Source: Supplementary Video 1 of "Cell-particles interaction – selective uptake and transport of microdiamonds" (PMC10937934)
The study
The authors add micron-sized diamond particles or latex beads to cultured mouse embryonic fibroblasts (MEF 3T3 line), image live and fixed cells, and ask how cells and particles interact and whether the cytoskeleton and myosin motors play a part.

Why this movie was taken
It is part of the basic description of untreated cells with diamonds only, with no inhibitor and no latex beads. The cell is transfected with EGFP–F-tractin, which labels filamentous actin (green). The red objects are carboxylated diamonds of about 1 µm, fluorescent because of nitrogen-vacancy colour centres, added at 5 µg/mL and left to settle on the glass-bottom dish. Where strong green and red signals overlap, the image looks yellow. It is a single-panel, magnified crop of a larger field, taken by fluorescence microscopy (40× oil objective) at 37 °C and 5% CO2, about 16 h after the particles were added. Images are 15 min apart; the printed clock runs from 0 to 75 minutes. Scale bar 5 µm.

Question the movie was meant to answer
How do a cell and the diamond particles lying near it behave over time?

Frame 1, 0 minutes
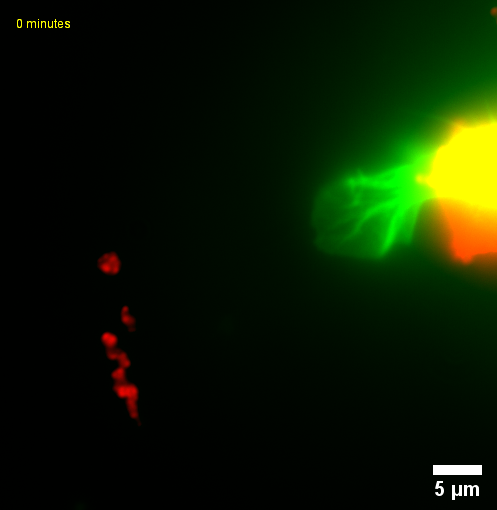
A mouse fibroblast is extending a fan-shaped lamella, about 10 µm wide, toward bare glass, while a group of diamonds lies roughly 20 µm beyond its edge. F-tractin shows two actin arrangements in this protrusion: a faint, thin sheet at the rounded front, and thick bundles that converge on the cell body. In fibroblasts generally, Arp2/3-nucleated branched actin pushes such a sheet forward, integrin adhesions grip the substrate, and bundles carrying myosin II pull against those adhesions. The bundles here are probably of that contractile kind, though neither myosin nor adhesions are labelled.

The cell body gives saturated diamond and F-tractin signals, with a strong diamond signal continuing just beside it. After 16 h of exposure the cell has probably already gathered a large particle load, but widefield imaging cannot tell whether it lies on, in or under the cell, and saturation hides its structure.

The outlying diamonds form a compact cluster, a small fragment and a chain about 9 µm long. No F-tractin-positive process visibly reaches them, so they serve as untouched targets. Diamonds cannot move themselves beyond drift or Brownian jitter, so the coming frames test whether the cell reaches these particles, and whether it then ignores, pushes or pulls them.

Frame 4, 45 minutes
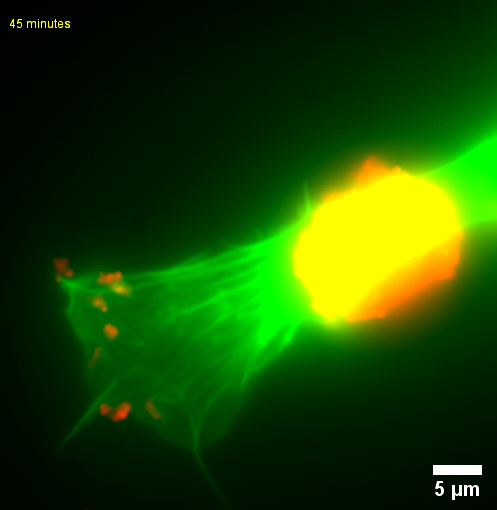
The fibroblast has probed toward the outlying diamonds, crawled to them and spread its lamella over their area. By 15 min the fan had given way to a spray of thin, wavy F-tractin processes, the longest running nearly 30 µm and passing among the diamonds. They are probably filopodia, or retraction fibres of a sheet that advanced and withdrew between images. By 30 min a narrow sheet, edged with spikes, had reached the small fragment, its front gaining about 0.6 µm/min.

Through this contact the diamonds stayed within about 0.5 µm of their places and the chain stayed whole. One new small clump appeared beyond them by 15 min, probably settled from the medium.

Between 30 and 45 min the lamella nearly doubled in width and the body, still until then, jumped about 13 µm with its diamond mass, which is therefore attached cargo. Long bundles and a concave margin between corners suggest tension, probably from myosin II. Only now did the chain break into clumps, some displaced by about 2 µm if neighbours are matched correctly. Contact with the spreading lamella, not the first touch, therefore probably pulled it apart. Overlap cannot show whether clumps are above, below or engulfed; none has demonstrably reached the body.

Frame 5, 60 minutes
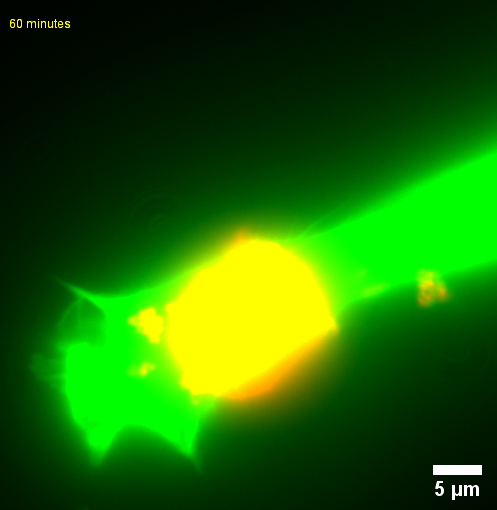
The fibroblast's body has nearly caught up with its front and is gathering the diamonds. The body and its cargo moved another 15 µm in 15 minutes, about 1 µm/min, continuing the jump of the previous interval at much the same speed. The leading margin gained only about 3–6 µm along its middle, filling in its former concave edge, while an upper corner held its place. The lamella therefore shortened and probably thickened, saturating F-tractin and hiding its bundles. Myosin II contraction against the front adhesions probably pulled the body forward; concave edges between pointed corners along one flank fit such tension, and thin sheets still edge the front.

No diamonds remain at the margin. Two clumps lie close to the body, and others probably make up the bumps on its mass. Most of this closing came from the body's advance, but the clumps also seem to have shifted several micrometres inward, which suggests retrograde actin flow or contraction carried them. Their overlap with F-tractin mainly reflects thicker cytoplasm and does not prove an actin coat or uptake.

Behind the body, another clump sits beside the trailing process, where the mass lay earlier, probably shed or left behind. Two slender diamond fragments lie at the base of that process.

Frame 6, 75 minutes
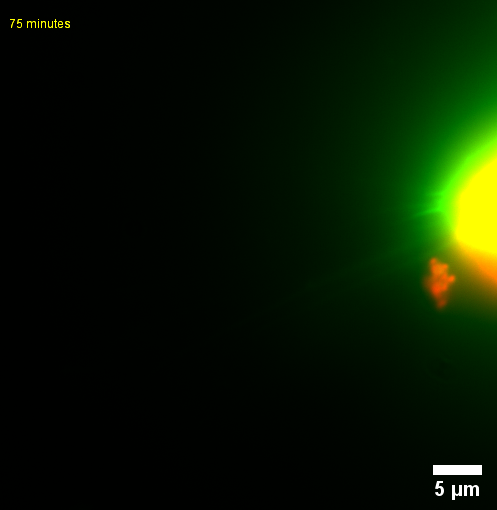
The fibroblast has reversed, letting go of its front and recoiling along its former trailing process with the diamonds it gathered. The visible edge of the body retreated about 30 µm and the old front nearly 40 µm, at least 2 µm/min and faster than any earlier advance of body or lamella. The clump beside the trailing process moved only about 1–1.5 µm, which rules out a stage shift. Fibroblasts in general retract abruptly, mostly at the tail (PMC10881163); here it is the front that lets go.

Front adhesions probably failed while the trailing process stayed anchored, so stored tension and myosin II contraction pulled the body back. Several faint, nearly straight F-tractin threads run at least 25 µm from the cell back across the area its lamella covered, as retraction fibres do when a cell withdraws from points that still hold.

No diamonds remain where the lamella lay, and the slender fragments at the base of the trailing process are gone too, so these left with the cell. They were therefore attached or internalised, probably now in its saturated mass, which is partly out of view. The clump left in place had no firm hold on the cell, though its changed outline shows it was jostled. It now shows little F-tractin, so its earlier signal reflected cell overlap, not a lasting actin coat.

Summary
A crawling fibroblast couples actin-driven protrusion at its front to contraction behind it, and here that cycle also gathers particles. At 0 min the cell extends a thin F-tractin-labelled lamella, with the outlying diamonds about 20 µm beyond it. At 15 min thin processes up to nearly 30 µm long pass among the diamonds; at 30 min a narrow sheet reaches them, yet they stay in place and the chain stays whole. By 45 min the lamella has spread over them, the chain is broken into clumps, and the body has jumped about 13 µm with a large diamond mass. By 60 min the body has moved another 15 µm, the lamella has shortened and the remaining visible clumps lie close to the body. By 75 min the cell has recoiled about 30 µm, roughly to where it began, leaving retraction fibres but no diamonds where its lamella had been. At 90 min it extends a new fan much like that at 0 min, with one clump still beside it. Branched actin probably drove the advance, and myosin II tension against unevenly held adhesions the catch-up and recoil. Neither myosin nor adhesions are labelled.

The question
The fibroblast reaches nearby diamonds, rearranges them, draws them toward its body and leaves with them; the diamonds hold still until the cell spreads over them, apart from one clump newly arrived by 15 min. The movie answers the question clearly at this level: thin processes at 15 min, sheet contact at 30 min, under or over the lamella at 45 min, beside the body at 60 min, and gone from the area at 75 and 90 min. It answers only partly how this happens. Individual clumps cannot be traced across the gaps, much of the closing at 60 min came from the body's advance, and saturated widefield signal cannot distinguish surface attachment from uptake. Another untreated cell in the study shows clumps moving inward along a protrusion while the body stays put, so inward transport does occur. Gathering may not need myosin II: the authors report continued search and uptake under blebbistatin. One clump stayed behind here, so holding is not universal. This is one cell.

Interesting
First, thin processes reached among the diamonds before the sheet followed. The authors read them as filopodia sensing particles. They could instead be retraction fibres of a sheet that came and went within 15 minutes, though the undisturbed diamonds argue mildly against that. Confidence in guidance is low: other processes spread away from the diamonds, and the encounter could be chance. Imaging every few seconds, and comparing headings toward diamonds with headings toward randomly placed virtual targets, would test it.

Second, the recoil, at least 2 µm/min, outpaced the earlier advance of the body and sheet, and a fresh lamella formed within 15 minutes. Front adhesions may have failed under contraction; the gathered particles or imaging light might have contributed. The retraction is certain, its cause is not. Paxillin and myosin II imaging at seconds-scale intervals, with particle-free and low-light controls, would help.

Third, one clump remained near the cell and showed little F-tractin after the recoil, whereas others were carried away. It turned and changed outline between 60 and 90 min, so it was not rigidly stuck to glass; at 90 min a short process from the new lamella reaches it. Cells may retain only engulfed or firmly attached particles; alternatively, it was only loosely touched. Confidence is moderate that its hold was weak, low on why. Confocal imaging with a membrane label and an outside-only particle stain could separate these cases.

